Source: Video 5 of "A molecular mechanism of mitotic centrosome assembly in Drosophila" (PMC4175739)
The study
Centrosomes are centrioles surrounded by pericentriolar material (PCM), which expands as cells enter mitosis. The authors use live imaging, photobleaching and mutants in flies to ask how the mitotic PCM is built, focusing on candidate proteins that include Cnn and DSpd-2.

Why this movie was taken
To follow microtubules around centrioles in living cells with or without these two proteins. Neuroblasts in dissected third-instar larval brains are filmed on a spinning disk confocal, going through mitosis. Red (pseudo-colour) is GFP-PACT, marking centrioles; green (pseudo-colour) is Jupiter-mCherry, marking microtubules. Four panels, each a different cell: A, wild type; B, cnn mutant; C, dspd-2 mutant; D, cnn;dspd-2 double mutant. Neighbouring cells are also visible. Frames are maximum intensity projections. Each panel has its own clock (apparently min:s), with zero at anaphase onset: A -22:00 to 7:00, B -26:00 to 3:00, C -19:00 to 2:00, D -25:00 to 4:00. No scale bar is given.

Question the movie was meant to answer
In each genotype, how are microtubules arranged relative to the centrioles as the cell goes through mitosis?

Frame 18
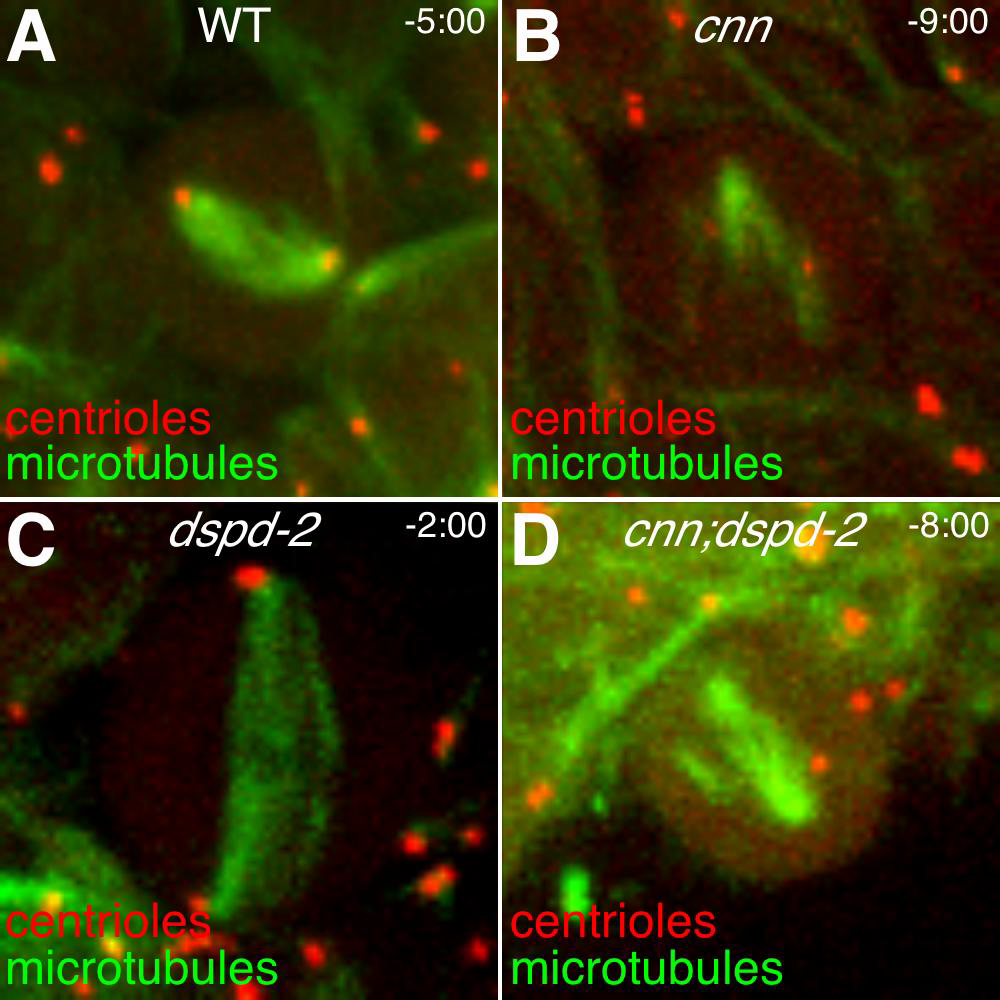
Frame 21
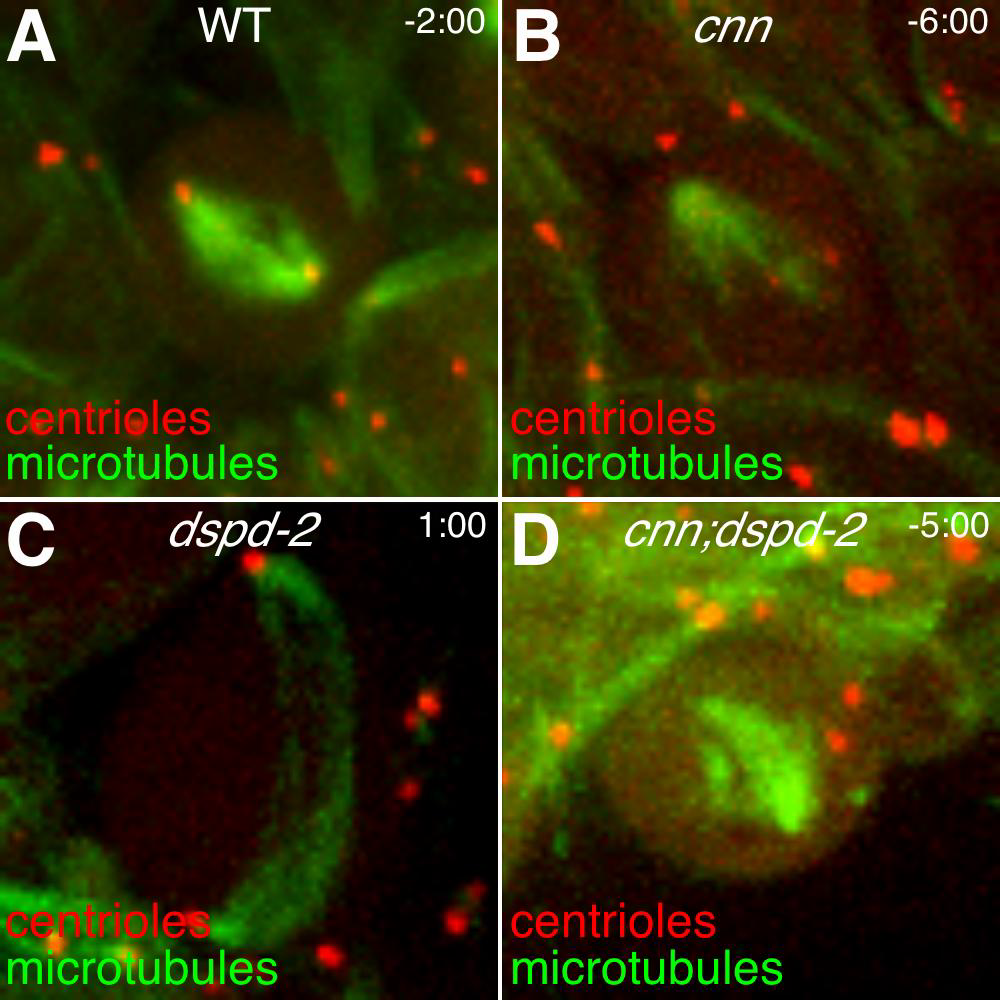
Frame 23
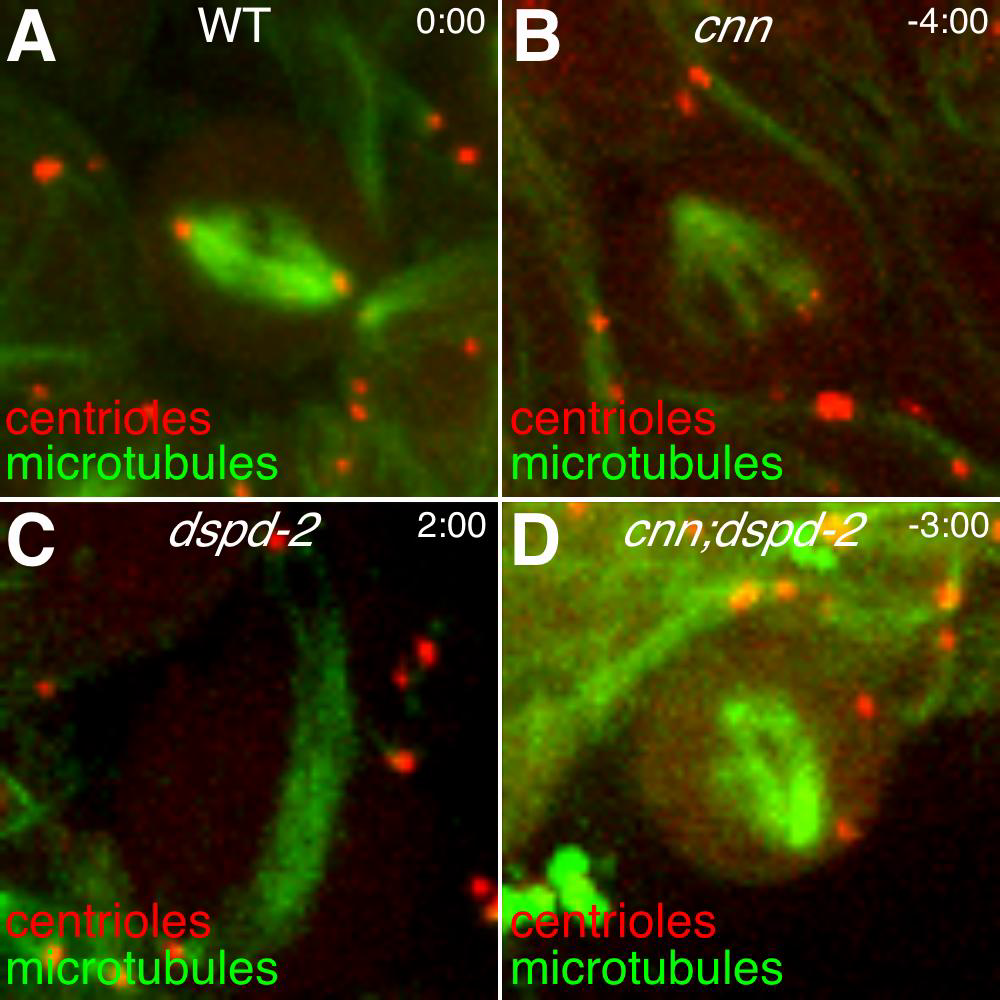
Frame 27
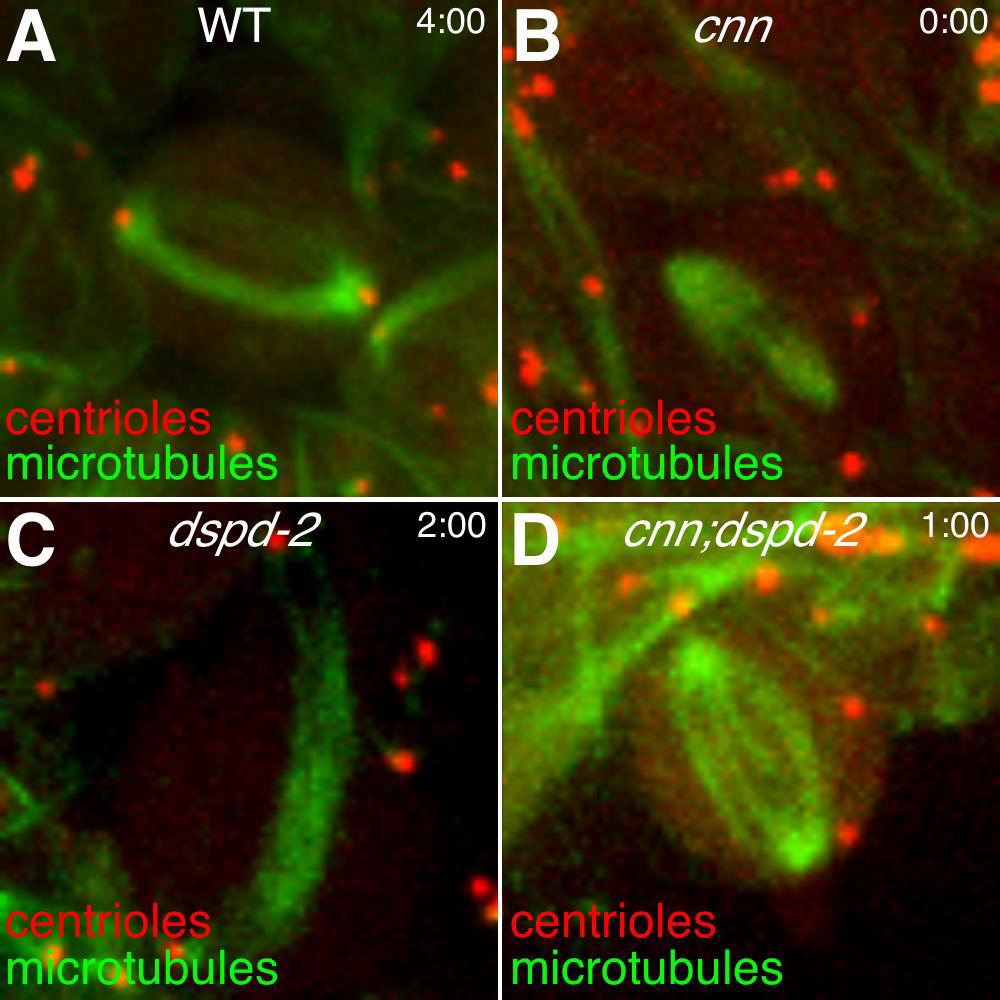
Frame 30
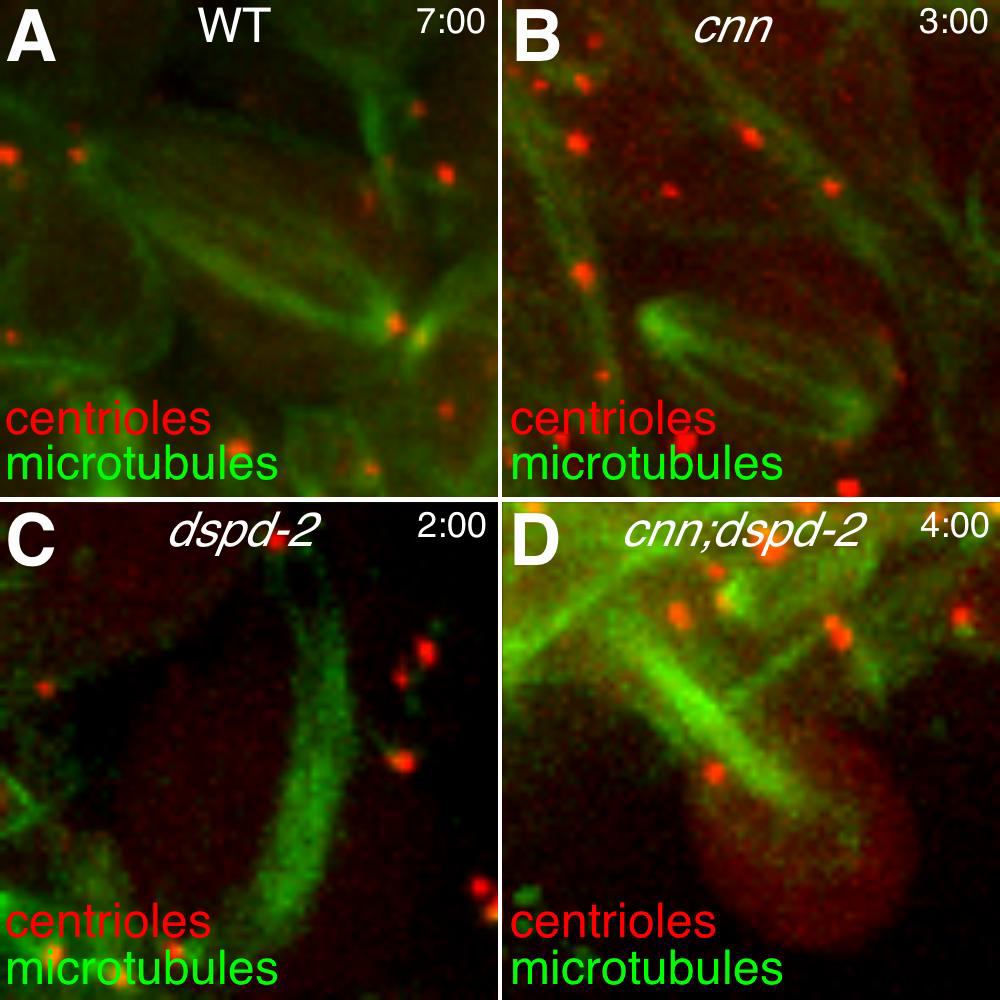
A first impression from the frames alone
A centriole stays beside an acentrosomal pole until anaphase, then moves toward the division plane. Seen in frames: from D -3:00 to 1:00 a PACT dot stays a short, fairly constant distance outside the bright pole for about five frames. From 2:00 to 4:00 dots appear progressively nearer the mid-spindle, ending beside the central rod near the neck, while the poles move the other way. Established: wild-type centrosomes normally travel outward with the poles. Inference: free drift does not easily explain a steady offset followed by equatorward movement. The pole may weakly capture the centriole until anaphase, after which cytoplasmic or cortical flow, or plus-end transport on midzone microtubules, could carry it to the furrow. Dot identity between 1:00 and 2:00 is uncertain because a second dot lies on the same flank.

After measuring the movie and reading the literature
Loose centriole passes spindle pole, then nears furrow
In one dividing fly brain cell lacking two centrosome proteins, a centriole with no visible microtubules sits beside a spindle pole for about five minutes and then, as the cell divides, a centriole that is probably the same one ends up near the cleavage site; what moves it was not tested.

In fly neuroblasts lacking both Cnn and DSpd-2, centrioles have no mitotic pericentriolar material and organise no visible microtubules. The first reader saw one such centriole beside a spindle pole before anaphase and nearer the division plane afterwards. All of this concerns one centriole in one cell. No test of attachment, flow or motors is possible from the movie.

What is seen: the source figure assigns both dots to this cell and shows one beside the lower pole at -1:00. In frames 23-27 it lies 1.25-1.60 um from the pole centre. From frame 27 to 30 its position along the spindle changes from -3.6 to -0.4 um relative to the midpoint, and larger errors in pole placement do not remove this. It ends beside the neck, 1.4 um off axis. The dim dot taken as a neighbour's shows little such shift.

What the tests say: a free random walk built from the centrioles' own earlier steps gives so narrow a distance in about 2% of runs, and so large an axial shift in 1-3%. Both results go against simple drift, as the first reader argued, although the null is post hoc, unconfined and based on few steps. They do not establish capture. The centriole arrived by a 2.6 um jump, slid round the pole from tip to side, and was already receding from frame 24. The second centriole, with no pole beside it, was at least as still over ten frames. Confinement near the cell edge would explain both.

After anaphase both centrioles shift in the same direction, and the second passes the midpoint toward the upper pole. That does not fit transport to the midzone. Meanwhile the lower half of the cell bulges out. Carriage by cell-shape change or cortical flow is the simplest account, but it is inferred; such flow is published for myosin in wild-type neuroblasts and was not imaged here. Against it, the detached centrioles of the cnn cell stayed on the polar side, 2.3-2.5 um from the pole.

Identity is the main weakness. At 27-28 the parallel link costs 3.3 um against 7.4 um when crossed, but a dot leaving focus while a neighbour's appears is not excluded. Before frame 18 the two cannot be told apart safely.

The detachment is known: a later paper states that these centrosomes do not associate with poles. Only the path after anaphase is unreported in what I read. It is a minor, single-cell extension.

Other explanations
1. Weak capture by the pole, released around anaphase. For: narrowest distance of 18 windows, p about 0.02 against free drift, while the pole itself moved up to 0.67 um per frame. Against: Q equally still away from the pole, P slides round the pole, distance rising from frame 24, n = 1. About 17%.
2. Plus-end transport on midzone microtubules. For: directed shift, and P overlies the spindle in frames 28-29. Against: Q passes the midpoint instead of stopping, P ends 1.4 um off axis, no link to microtubules visible. About 7%.
3. Dot swap: P leaves focus, Q becomes the lower dot, a neighbour's centriole the upper one. For: 1 min interval, crowding, projection; Q to the lower dot is 2.61 um, a step size with one precedent. Against: needs a loss and a gain in the same minute; crossed linking without loss costs 7.44 against 3.30 um. About 15%.
4. Pure random drift. For: P had made a 2.6 um jump before anaphase. Against: p about 0.01-0.03. About 8%.
5. Frame or tissue drift alone. For: upper-left tissue moves left about 30 px per frame at 28-30. Against: the shift survives in spindle coordinates and the presumed neighbour's dot does not share it. About 3%.

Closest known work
Nearest: PMC10497398 (passages opened). It states that cnn,spd-2 mutant centrosomes lack PCM, fail to organise microtubules and do not associate with spindle poles. Left as new: only the path of one centriole after anaphase onset.
PMC4175739 (source, opened): same cell, stops at -1:00 in the figure.
PMC5680339 (passages opened): wild-type neuroblast myosin flows to the furrow; a possible carrier, no centriole cargo shown in the passages read.
PMC8933627 (passages opened): active centrosomes move toward the cytokinetic bridge in zebrafish and human cells, Rab11-dependent; similar destination, different state and timing.
PMC2064428 (my recalled id for an older cnn paper): not available, so untested.

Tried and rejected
Could not be run: 3D tracking, faster sampling, membrane or myosin marker, second double-mutant cell.
- Random-walk null: came out against free drift, for both the narrow distance and the later shift. My first version lacked this test and called the interpretation unsupported; that is withdrawn.
- My earlier argument that Q had been near the pole and left before anaphase is dropped: the link at 17-18 is ambiguous.
- Repeated frames in panel D: none.
- Context registration: tissue is not rigid late on, so spindle coordinates were used.
- cnn panel as a repeat: does not repeat.
- Ten literature searches: no paper found on PCM-less centrioles moving to the furrow in fly neuroblasts; older paywalled cnn work unread.

